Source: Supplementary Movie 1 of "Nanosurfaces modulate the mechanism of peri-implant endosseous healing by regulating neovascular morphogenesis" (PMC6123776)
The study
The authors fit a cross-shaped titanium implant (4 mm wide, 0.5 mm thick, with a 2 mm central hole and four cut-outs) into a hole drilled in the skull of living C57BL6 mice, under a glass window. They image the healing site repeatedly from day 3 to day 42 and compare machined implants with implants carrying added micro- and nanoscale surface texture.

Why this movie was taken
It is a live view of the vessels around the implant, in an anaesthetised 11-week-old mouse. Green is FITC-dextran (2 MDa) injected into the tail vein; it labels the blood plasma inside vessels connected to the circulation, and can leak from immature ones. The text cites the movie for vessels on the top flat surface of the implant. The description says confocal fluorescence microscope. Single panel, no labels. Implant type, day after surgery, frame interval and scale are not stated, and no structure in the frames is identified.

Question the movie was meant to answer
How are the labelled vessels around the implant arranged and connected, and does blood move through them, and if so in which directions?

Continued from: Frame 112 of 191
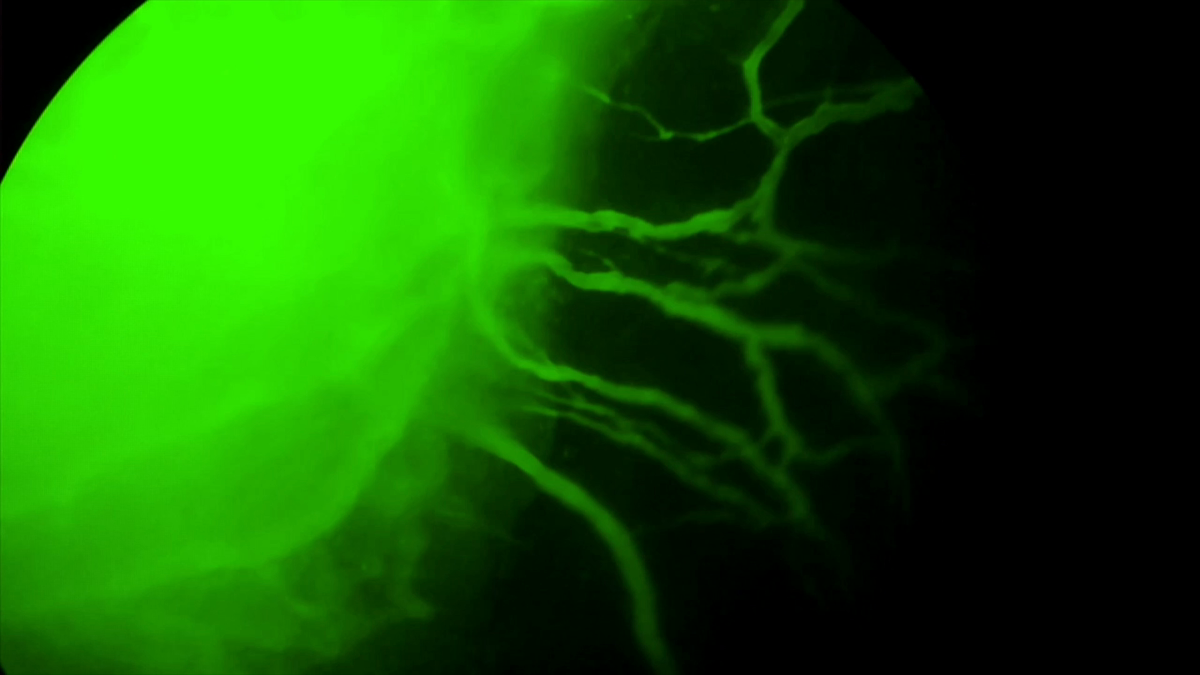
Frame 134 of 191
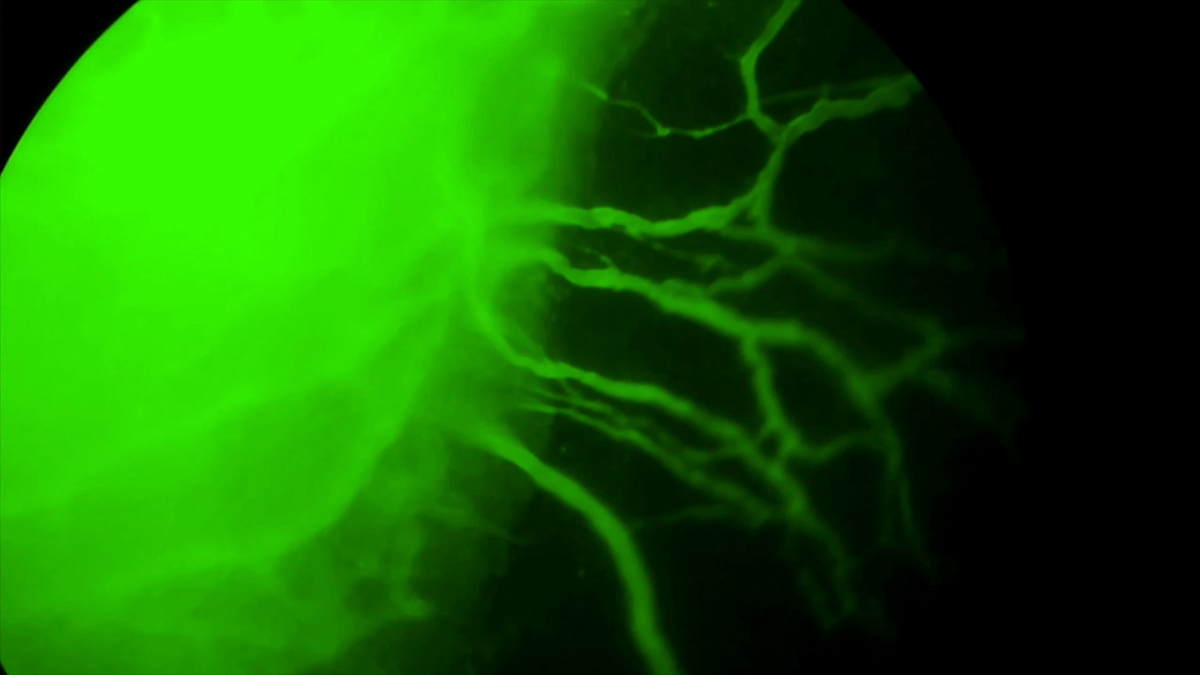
The vessels keep the same routes and calibre, and blood keeps moving through them in the same directions. A fine strand below the curved vessel carries blood out from the tissue side to the tiny ring, through the ring's near limb and into the side branch, which returns it to the second parallel vessel. Outflow and return are therefore joined over the dark area.

The far branches dim and then brighten along with the tissue glow and the edge of the field, so illumination or focus is revealing lumens that were already filled. The arc I took as closing the far network is better read as a relay point. Where it turns back toward the second parallel vessel, other branches continue outward. That vessel's far end also runs on and appears to split, while the curved vessel breaks up into fine, closely spaced branches that may interconnect. The local loops probably exchange blood with a wider bed, and because the second vessel runs toward the tissue, its far end is more likely an inlet than an outlet.

The faint strand now reaches the side of the wide vessel, making a connection likelier, though a crossing in depth remains possible. The thin capillary's plasma pieces have not moved.

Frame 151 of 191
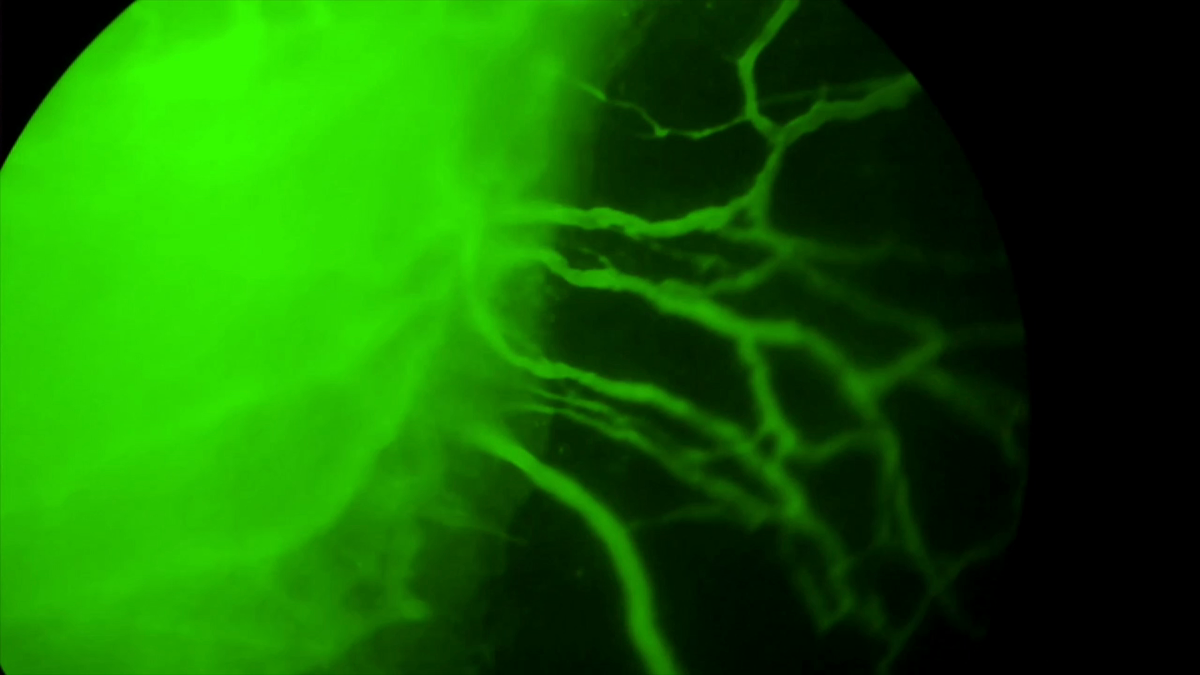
Blood enters the network from its far side. In the outer branch of the arc, bands move slowly inward to the arc's turn; in the far stretch of the second parallel vessel they also move inward, and in the thin link they run from that vessel to the tiny ring. The far branches are thus sources for the vessels that run toward the bright tissue.

A long, thin vessel comes into view beyond the fork at the far end of the second parallel vessel. It slants inward from the edge of the field and meets or crosses that fork's tip. The outer branch of the arc heads toward the same edge, so the two may join there, though nothing shows which way the thin vessel flows.

The curved vessel's fine end branches look more like narrow loops, with neighbouring limbs meeting at a shared tip. That fits sprouts that have fused into capillary loops, although overlap could mimic it.

None of this is visible growth: the new lengths appear gradually as the field edge brightens there while the tissue glow dims. These opposite changes point to uneven illumination or focus moving across the field. The pieces in the thin capillary stay where they were.

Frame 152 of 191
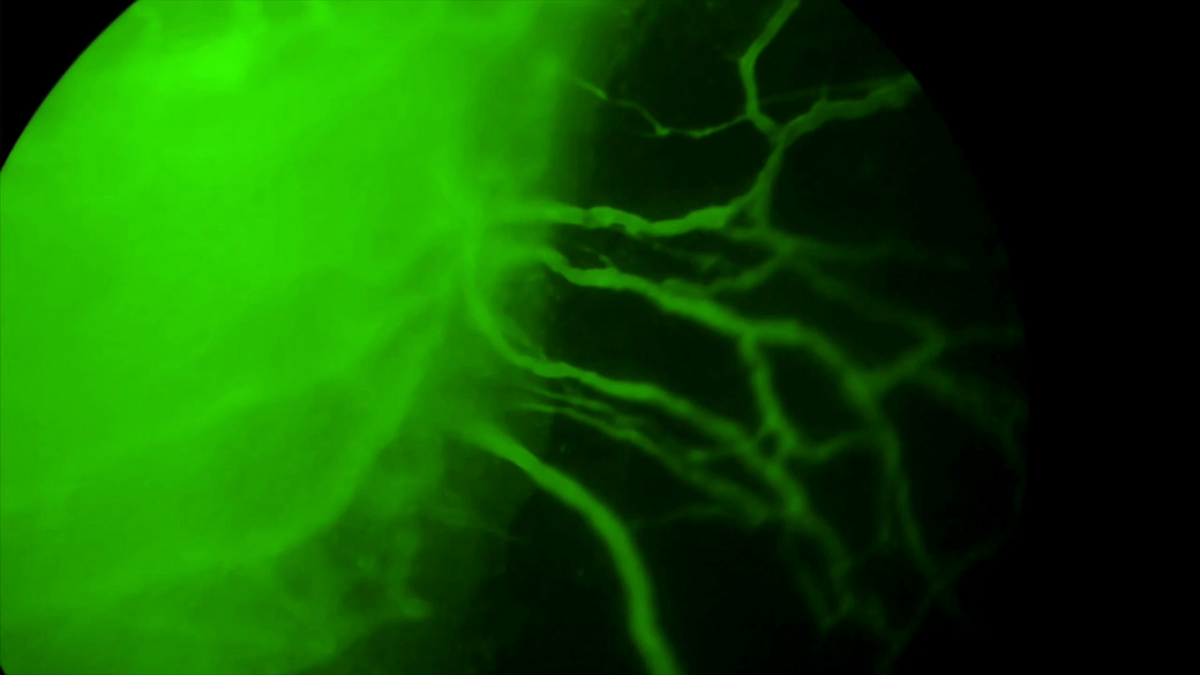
The vessels keep the same routes and calibre across this single-frame step, and blood keeps moving through the dimming. Bands step inward along both branches of the upper vessel's outer fork and on toward the bright tissue in the upper vessel itself, while a fine strand below the curved vessel still carries blood outward.

The outer branches of the arc, the fork at the second parallel vessel's end and the thin vessel slanting in from the edge all fade at once, together with the background there. Blood draining or a vessel closing would affect particular branches, so these lumens have probably stayed filled and simply lost illumination or focus. The links I proposed near that edge are therefore neither strengthened nor weakened.

The tissue glow dims slightly too, and the coarse mesh along its lower margin stands out better, which keeps deeper plasma-filled vessels likely there, though folds holding dextran remain possible. The thin capillary between the upper pair shows no movement.

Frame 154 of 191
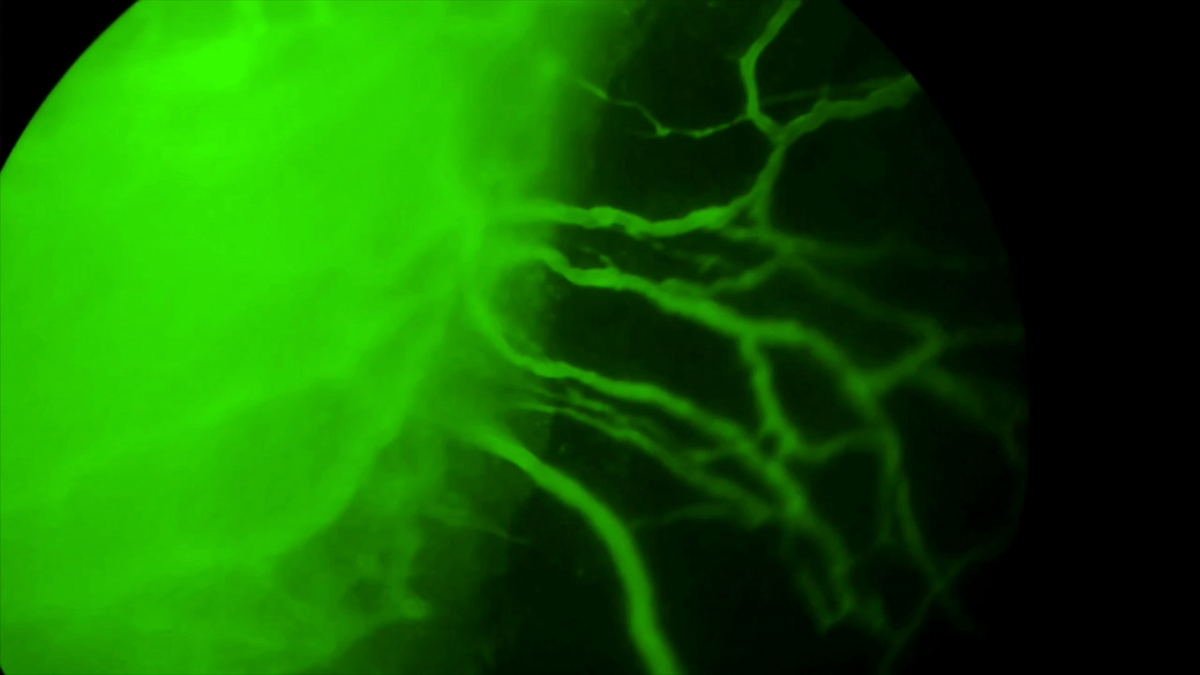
The vessels keep their courses and calibre, and the far branches that had just faded become visible again, supporting the view that they had stayed filled with plasma. The return comes in a single frame, after a slightly dimmer one, and the tissue glow and background brighten with it. Refilling from one inlet should instead advance branch by branch, so illumination or focus is the better explanation. The thin vessel slanting in from the edge again meets or crosses the fork's tip at the same place, though a true junction is still unproven.

The haze also softens the curved vessel's upper root, while its continuation over the dark area remains filled. Flow is unchanged: blood still runs toward the bright tissue in the upper and curved vessels and outward from the cross-link along the arc. The dark spaces show no spreading dextran, so there is no sign of new leakage.

In the thin capillary between the upper pair, the plasma pieces stay in place.

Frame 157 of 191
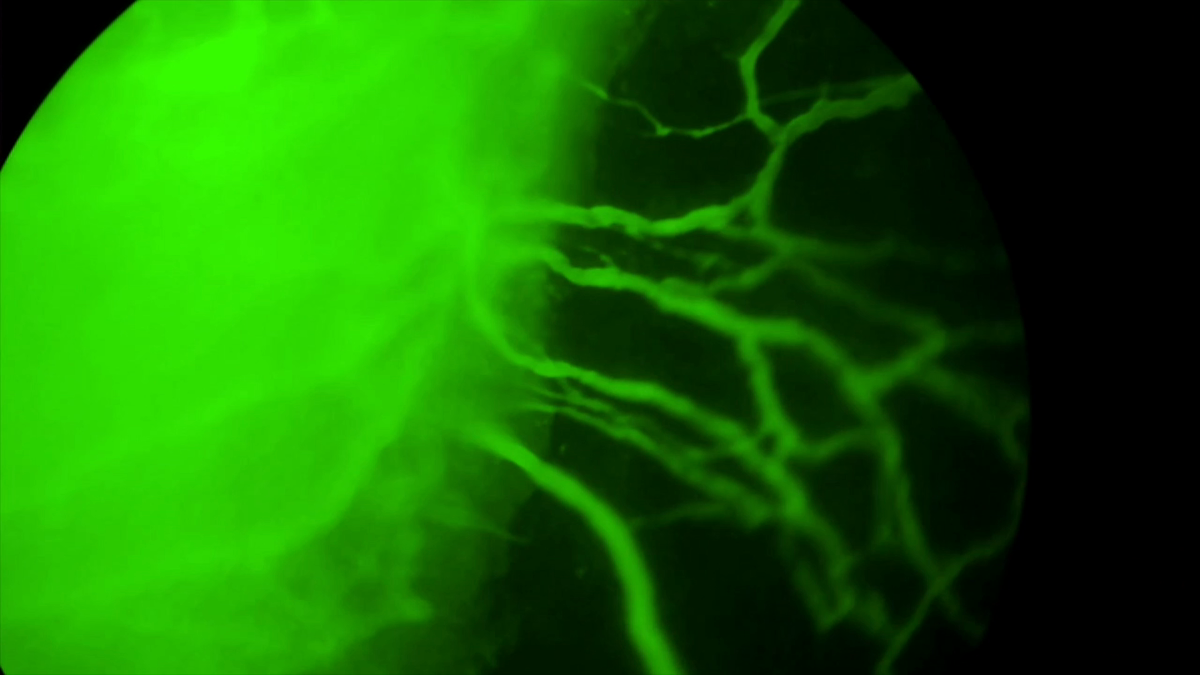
The vessels keep their courses and calibre, and plasma now outlines what is probably a larger loop at the network's far edge. The thin vessel that slants past the fork's tip can be followed farther. It bends along the edge of the field and runs back toward the outer branch of the arc, which seems to split where the two approach. This strengthens my earlier suggestion that they join. If the contacts are true junctions, blood could pass between the arc and the fork by this outer route as well as through the second parallel vessel, although part of the path lies at the very edge of view and overlap remains possible. No moving band can be followed along it, so whether and which way it flows is unknown.

The route was already faintly visible, and it brightens together with the other far branches and the background, so improved illumination or focus explains it better than growth or new filling. Nearer the tissue, blood keeps moving inward through the upper vessel and outward along the arc and a fine strand below the curved vessel. The pieces in the thin capillary do not move.

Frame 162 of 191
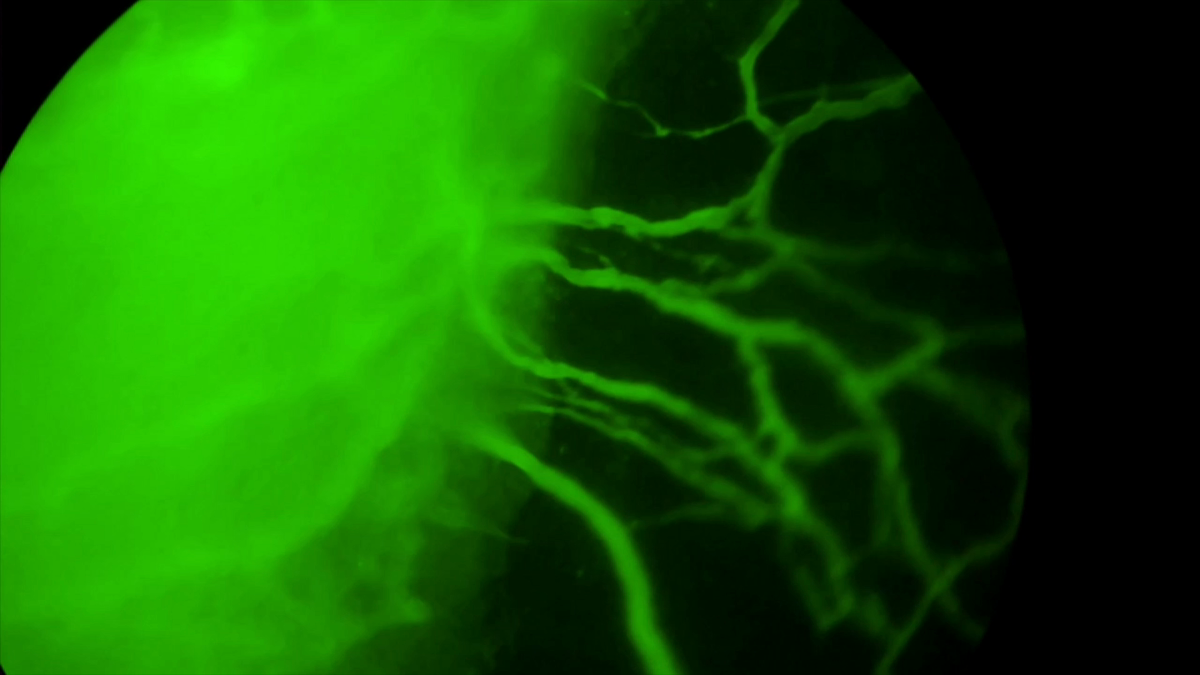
The vessels keep their courses and calibre, and the far branches now show which way they feed the network. Bands run inward along the lower outer branch near the arc's turn, and from the curved vessel's narrow end loops back toward the curved vessel. So these far capillary loops supply blood to the vessels that carry it toward the bright tissue.

The outer route along the field edge stays in the same place from frame to frame while the tissue glow dims, so it is a lasting vessel rather than a momentary effect of brightness. Its thin, sharply focused outline runs straight past the fork's outer limb, which seems to continue blurred on the other side, so a crossing at a different depth is at least as likely there as a junction.

The second parallel vessel's fork may have a further link. Its inner limb fades toward the curved vessel's narrow end loops, and a faint strand seems to bridge the gap. If real, it would let blood cross between these neighbours beyond the tiny ring, though blurred overlap could look the same.

The dark spaces gain no dextran, so the dimming glow gives no sign of spreading leakage. The thin capillary's pieces stay put.

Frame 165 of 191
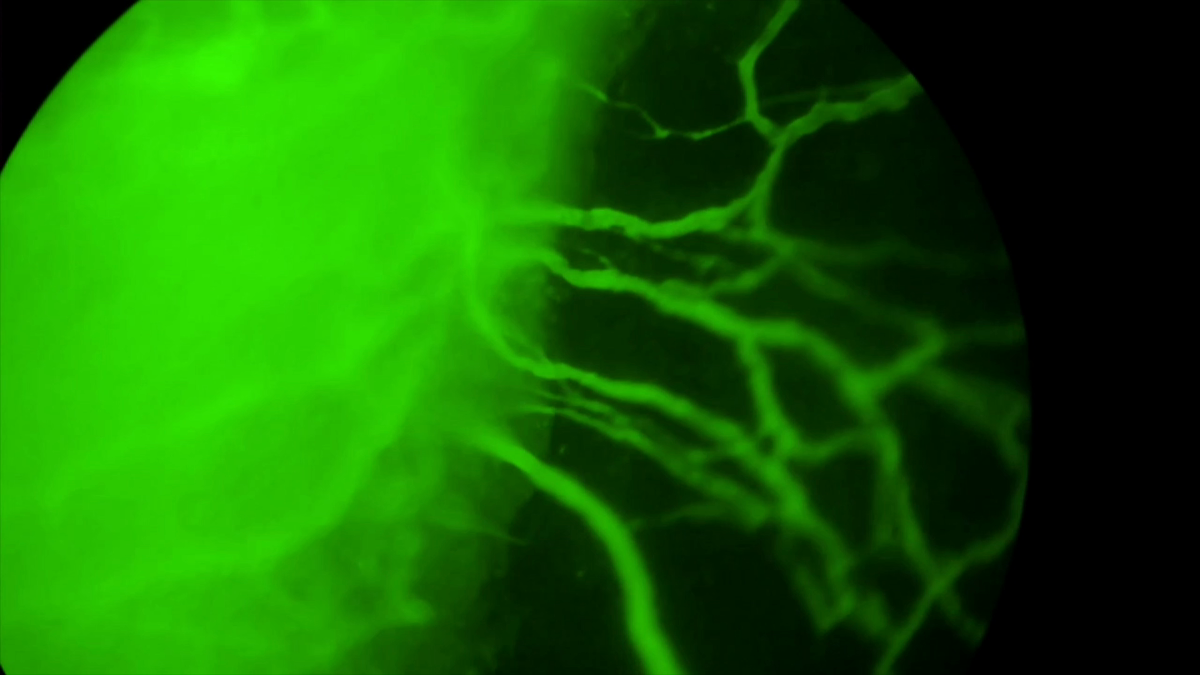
The vessels keep their courses and calibre, and plasma shows another branch at the cross-link between the upper two parallel vessels. It separates from the arc and runs almost straight toward the field edge. If it arises there, the cross-link is a hub rather than a simple bridge. The hub is supplied from the upper vessel's outer fork and sends blood out along the arc in these frames, but no band can be followed in the straight branch, so it may be an inlet or an outlet. It was already faintly present and stays in place as the tissue glow and background brighten together, so it has not just grown or filled. Its blurred outline suggests that it lies at a different depth, so a crossing remains possible.

Bands also keep moving inward along the arc's outer branch. In the thin capillary between the upper pair, the plasma pieces and the faint broken streak toward the cross-link stay where they were. The dark spaces show no spreading leakage.

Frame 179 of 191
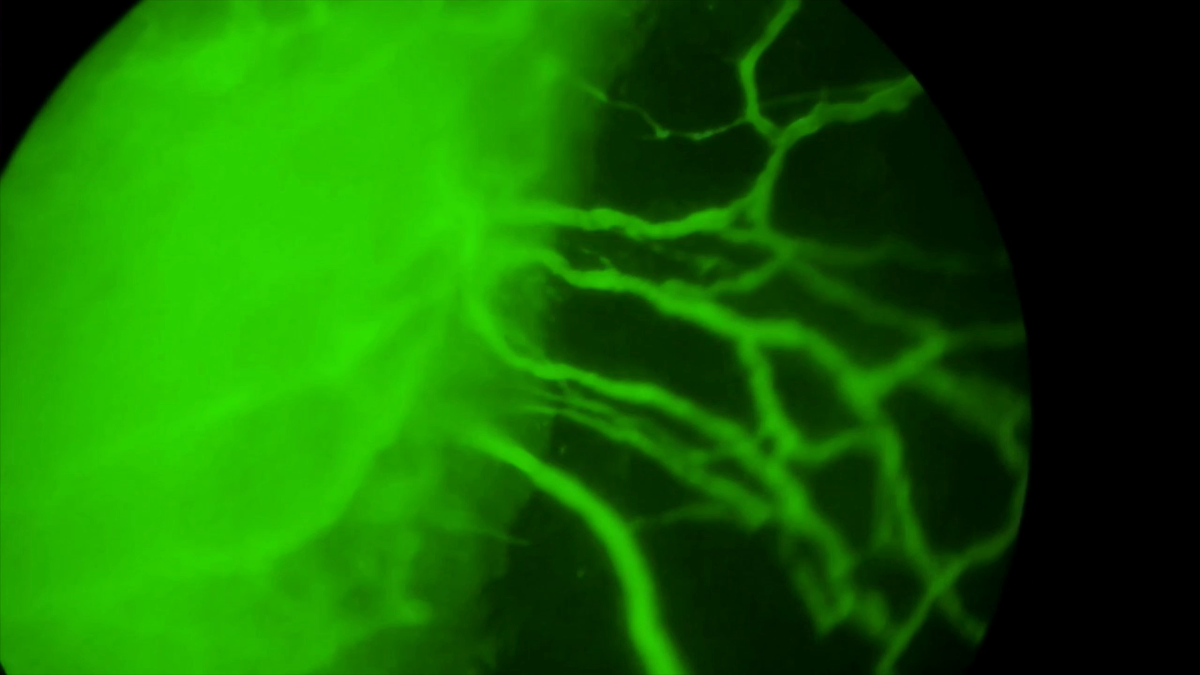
The vessels keep their courses and calibre, and with the far side well lit, inflow can be followed along several outer branches at once. Bands move inward along both outer branches near the arc's turn, along the second parallel vessel's far end and from the curved vessel's end loops. The network over the dark area therefore gathers blood from many outer branches into the few larger vessels that run toward the bright tissue, as a collecting, venule-like bed would.

The outward branch at the cross-link and the outer route along the field edge stay filled with plasma while the tissue glow dims, mostly within the first few frames. Haze alone would be expected to fade with the glow, so these are probably lasting lumens, though whether they truly join the network is still unproven. The vessels and the dark spaces between them brighten slightly together, which fits illumination shifting toward this side better than leakage.

In the thin capillary between the upper pair, the pieces near the roots and near the cross-link keep their places. They may mark the two ends of one narrow channel, although its middle is too faint to confirm this.

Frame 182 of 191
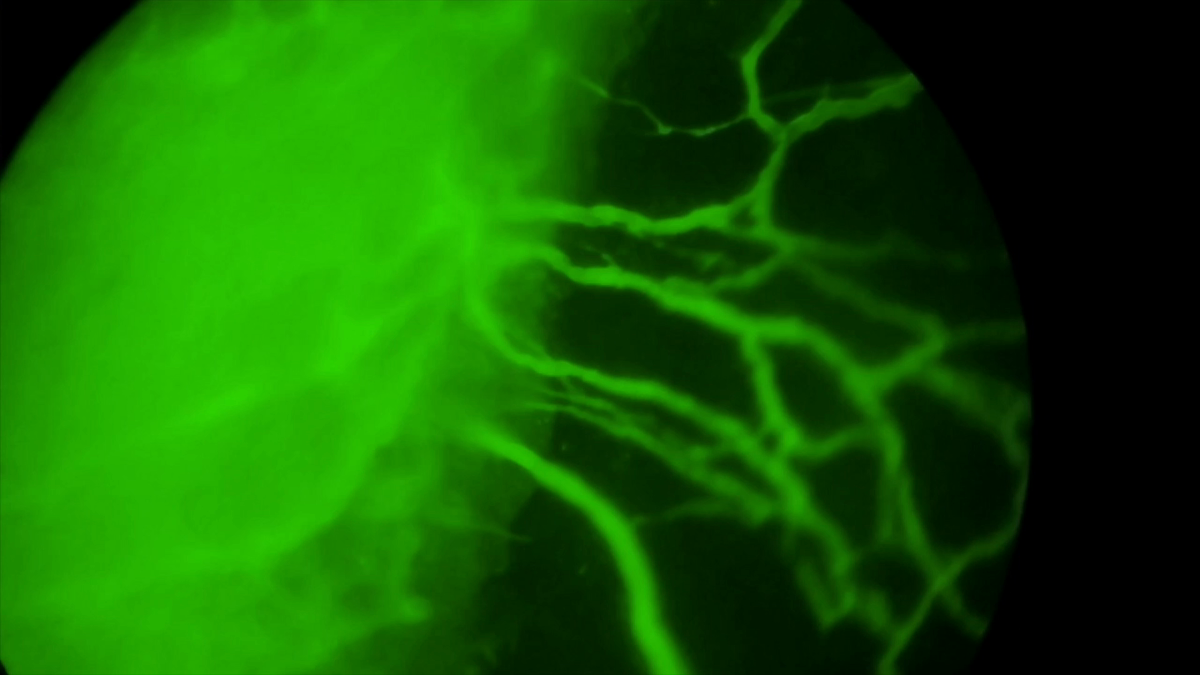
The vessels keep their courses and calibre, and blood keeps moving inward from the outer fork and outward along the arc while the bright tissue dims step by step over these three frames. As the haze thins, fine plasma-filled strands beside the bend of the curved vessel stand out more crisply. One runs close along the bend and meets the vessel near the edge of the glow, which strengthens the small bypass I proposed earlier, though overlap in depth remains possible. Below it, several narrow strands run side by side out of the tissue. These include the two in which I have followed blood moving outward, so this margin probably supplies the dark area through capillary-sized channels while the larger vessels bring blood back. They were already faintly present, so better contrast or focus explains them, not sprouting.

In the thin capillary between the upper pair, the short spur beside the second vessel and the specks near it are where they have been throughout. The dark spaces show no spreading dextran.

